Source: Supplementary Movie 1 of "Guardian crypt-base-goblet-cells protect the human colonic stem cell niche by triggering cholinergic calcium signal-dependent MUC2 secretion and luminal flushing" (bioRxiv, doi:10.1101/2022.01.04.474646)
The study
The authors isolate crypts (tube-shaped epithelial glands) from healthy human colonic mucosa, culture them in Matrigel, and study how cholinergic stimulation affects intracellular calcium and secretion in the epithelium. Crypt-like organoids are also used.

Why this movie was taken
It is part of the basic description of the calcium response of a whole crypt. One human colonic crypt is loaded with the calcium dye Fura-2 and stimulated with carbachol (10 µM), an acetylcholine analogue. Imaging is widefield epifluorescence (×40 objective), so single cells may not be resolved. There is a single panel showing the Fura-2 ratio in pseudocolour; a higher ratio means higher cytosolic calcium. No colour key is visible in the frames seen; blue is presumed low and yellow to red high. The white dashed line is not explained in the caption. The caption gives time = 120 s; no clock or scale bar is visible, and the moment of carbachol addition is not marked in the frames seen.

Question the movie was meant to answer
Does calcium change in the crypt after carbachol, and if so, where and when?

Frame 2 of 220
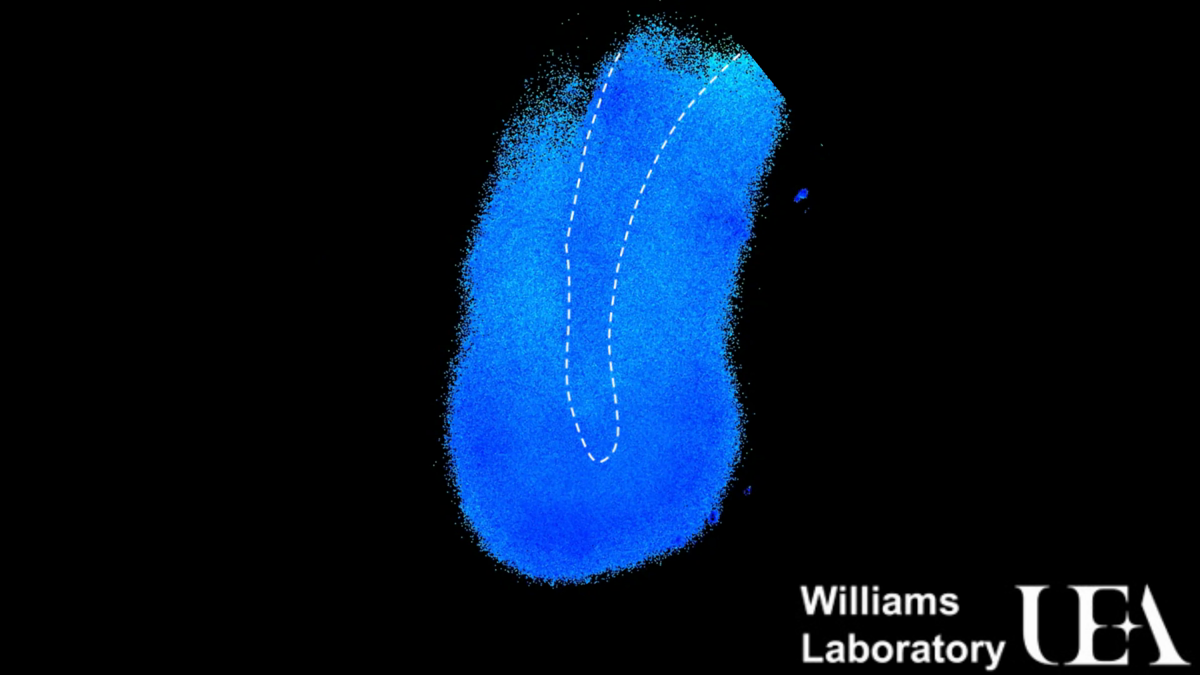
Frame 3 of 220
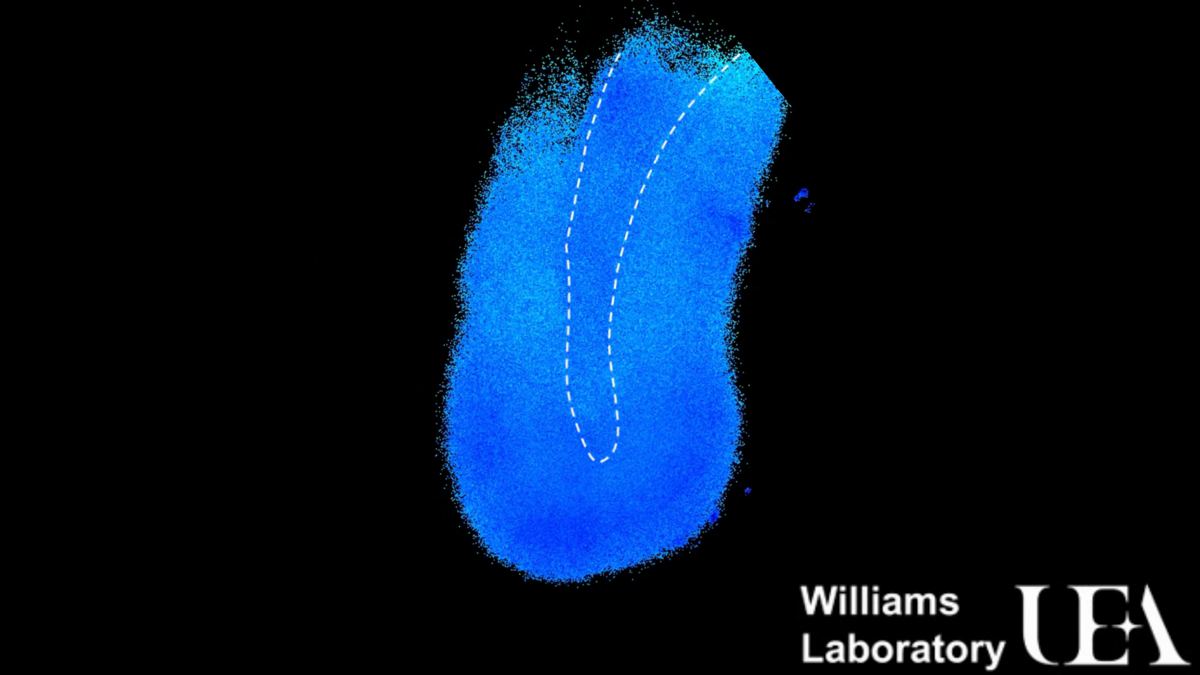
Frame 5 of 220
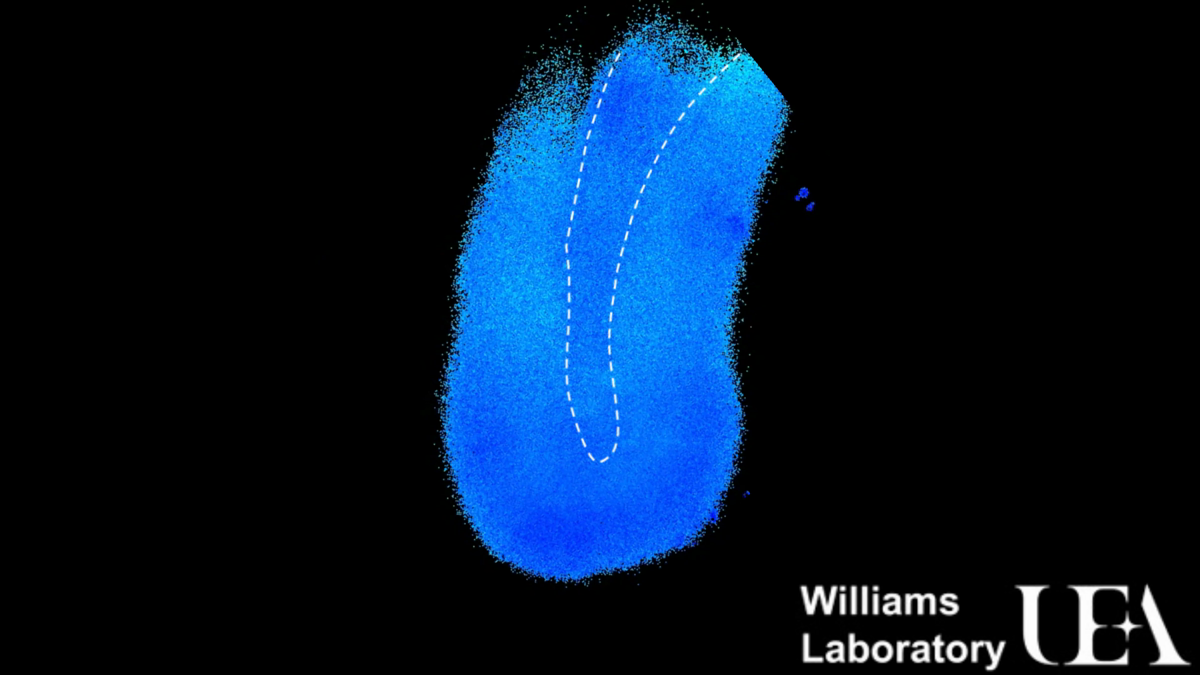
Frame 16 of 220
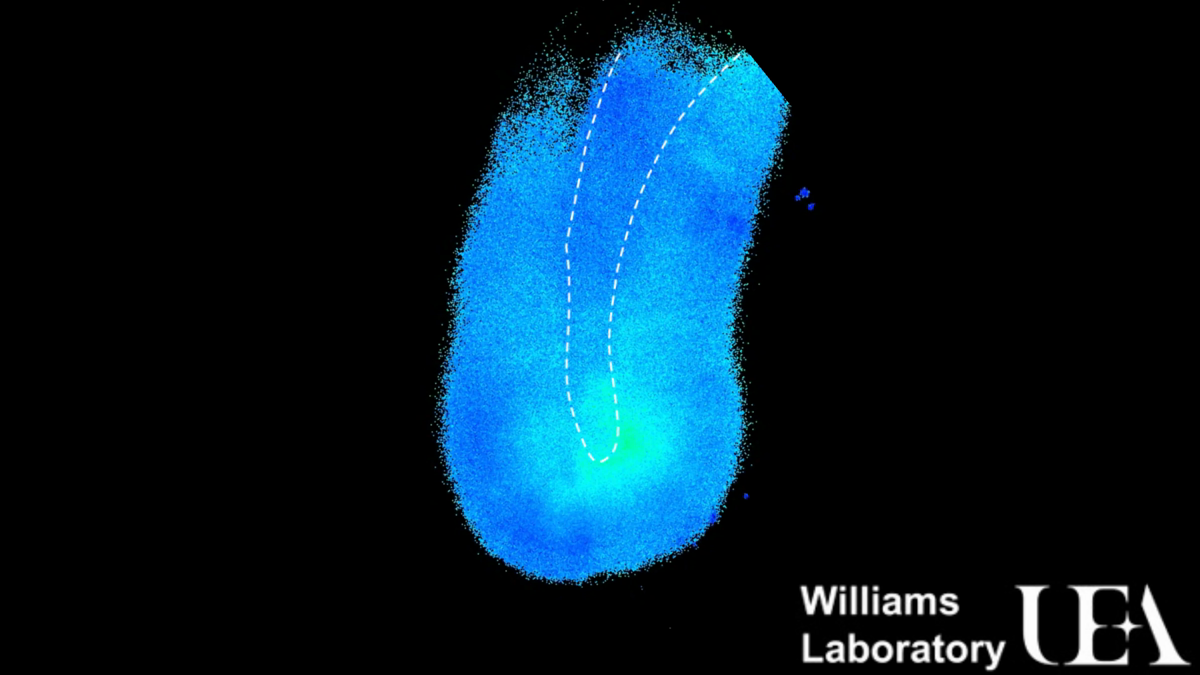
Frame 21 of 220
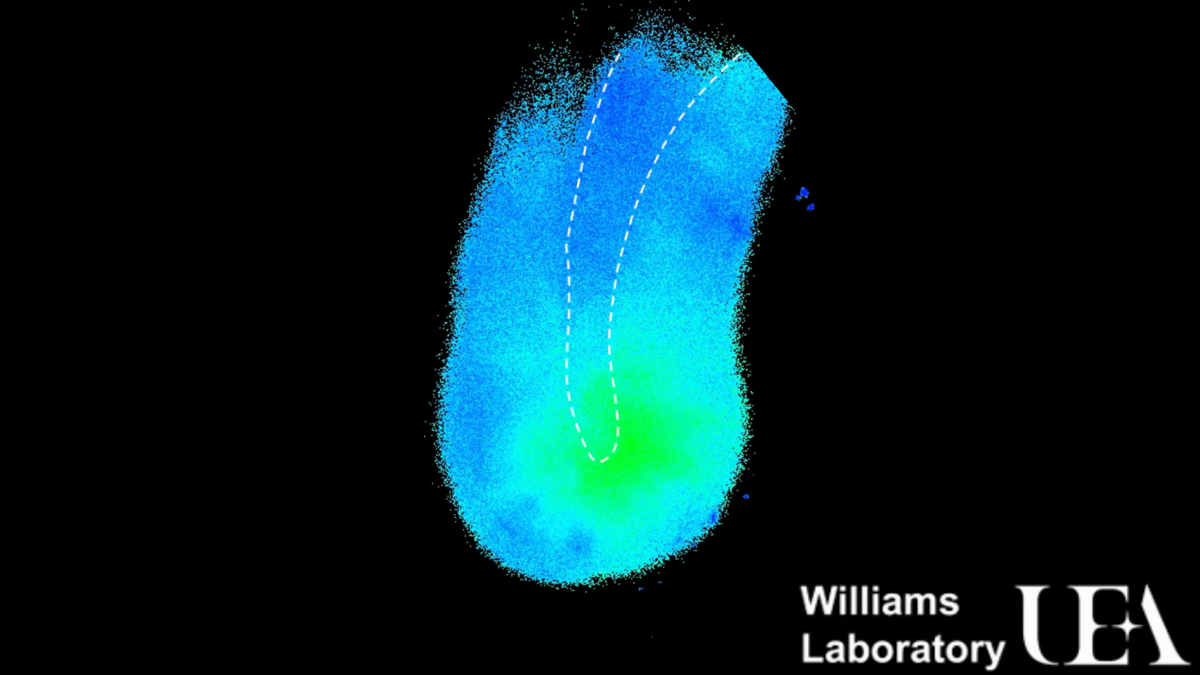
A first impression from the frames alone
Calcium rises first at the luminal side of the base, although the agonist probably arrives from the basal side. Seen: the base is at rest in frame 7. A small rise appears right beside the lumen tip by frame 13 and grows outward to the basal edge through frames 16-21, while two patches near the basal surface stay low until about frame 26. Established: IP3 receptors cluster apically in some secretory cells, and acidic stores can also trigger release there. Inference: a few cells with a sensitive apical store may set the start, while most receptors are probably basolateral. Overlying cells in widefield could mimic a luminal start.

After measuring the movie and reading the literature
Crypt calcium signal starts beside the lumen
In three of three calcium movies of human colon crypts or organoids, an acetylcholine mimic raises calcium first on the side facing the lumen and only later at the outer edge; this is real and is already a headline result of the source paper.

What cannot be shown comes first. Movie 1 is widefield and cannot resolve single cells, and no recording maps where the signal starts when a calcium channel is blocked. So the place of the first rise is seen; its cause is inferred.

A crypt is a blind tube whose cells point their apical ends at the lumen and their basal ends outward, towards nerves or, here, the bath. The reader noticed that after carbachol calcium rises beside the lumen before the outer edge, the opposite of where the drug should arrive.

The observation is real. In Movie 1 the first strong change is a compact focus on the right margin of the lumen tip, about 11 noise units above baseline by frame 9 and 33 by frame 13. Around the base, 11 of 11 sectors reach half their own response earlier near the lumen (frames 18-20) than near the basal edge (21-26). These sectors share blurred light and count as one crypt.

The confocal movies give the stricter test. In Movie 2, 19 of 21 wall sectors rise apically first and 2 basally. In Movie 3, 14 of 17 scorable sectors rise apically first, 1 basally and 2 together. Timing each region against its own final level gives 20 of 21 and 15 of 19. The claim therefore covers most of the wall in three specimens, not every cell.

The mechanism is only partly supported. Muscarinic receptor lies along the basal border, while InsP3R3, TPC1, CD38 and acidic organelles lie beneath the apical membrane. The signal comes from stores, and blocking PLC, two-pore or ryanodine channels, or adding caffeine, shrinks it. Against this, two InsP3-receptor inhibitors, 2-APB and xestospongin C, had no significant effect, and TPC1 in one organoid panel looks scattered. The drug tests report amplitude, not starting pole.

None of this is new. The abstract states that signals begin at the apical pole, Fig. 2g marks the site, and Fig. 8d draws basal receptors with an apical-to-basal wave. Apical initiation is also established in salivary acinar cells, with related store biology in pancreas. The laboratory's earlier crypt papers were not retrieved.

One exception deserves a note: a wedge in Movie 2's right wall brightens from the basal edge at frame 37, against 55-64 in mid-wall. It may be an obliquely cut cell.

Verdict: a correct observation and a sensible inference, already a central result of the source paper.

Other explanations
1. Wall cells above or below the lumen mimic a luminal start in widefield. Test needed: optical sections. It cannot be run on Movie 1. Movies 2 and 3 are confocal and show the same order in 19/21 and 14/17 sectors, but they are other specimens. About 5% as the full explanation; it probably blurs Movie 1.
2. Threshold or blur effect. Test run: timing relative to each region's own level; the lag remains. About 3%.
3. Agonist reaches the lumen first. Test needed: image a tracer dye; not available. Against it: signal begins at the blind end and receptor stain is basal; delivery is by two-way tap. About 3%.
4. Apical-first is not universal. Movie 2: 2 of 21 sectors (neighbouring, right wall) are basal-first, onset 37 vs 49 and 43 vs 46; one of these two reverses rank against its neighbour but both stay basal or near-basal by other thresholds, and only 1 remains basal on own-level timing. Movie 3: 1 of 17 basal-first, by one acquired image, a tie on own-level timing. This narrows the claim to 'most of the wall'.

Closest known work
Nearest: the source preprint 10.1101/2022.01.04.474646 (opened). Same apical start, cell identity and proposed mechanism. Nothing of the finding is left as new; only my sector counts and the basal-first exception are added.
PMC8352588 (opened, passages): salivary acinar cells in live mice; nerve-evoked calcium starts in the apical ER and at higher stimulation forms an apical-basal gradient. Same polarity; different gland, no stem cells.
PMC10977991 (opened, passages): pancreatic acinar cells; apical acidic stores and granules, TPC1/2. Same store type; different cell and mainly CCK.
PMC2887489 (opened, passages): apical InsP3 receptors in pancreatic acinar cells; structural parallel.
PMC6949263 (opened; search for calcium and GCaMP gave no match): murine cholinergic niche.
The laboratory's earlier crypt papers (refs 9, 22, 25) were not retrieved or read.

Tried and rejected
Repeated or spliced frames in Movie 1: none. Threshold-only onset: rejected by own-level timing. Shape change: valid area grows from 126,851 px at f1 to 137,449 at f13 and 149,876 at f121, so edge pixels are less reliable. First lumen detection in Movie 2 failed (joined to outside); repeated with the mouth closed. Movie 3's upper-left hand-placed line gave mixed order, and its sectors at 120-140 degrees are ties or basal-first. Movies 2 and 3 hold each acquired image for 3 frames, so a one-image lag is weak. Sectors are not cells.

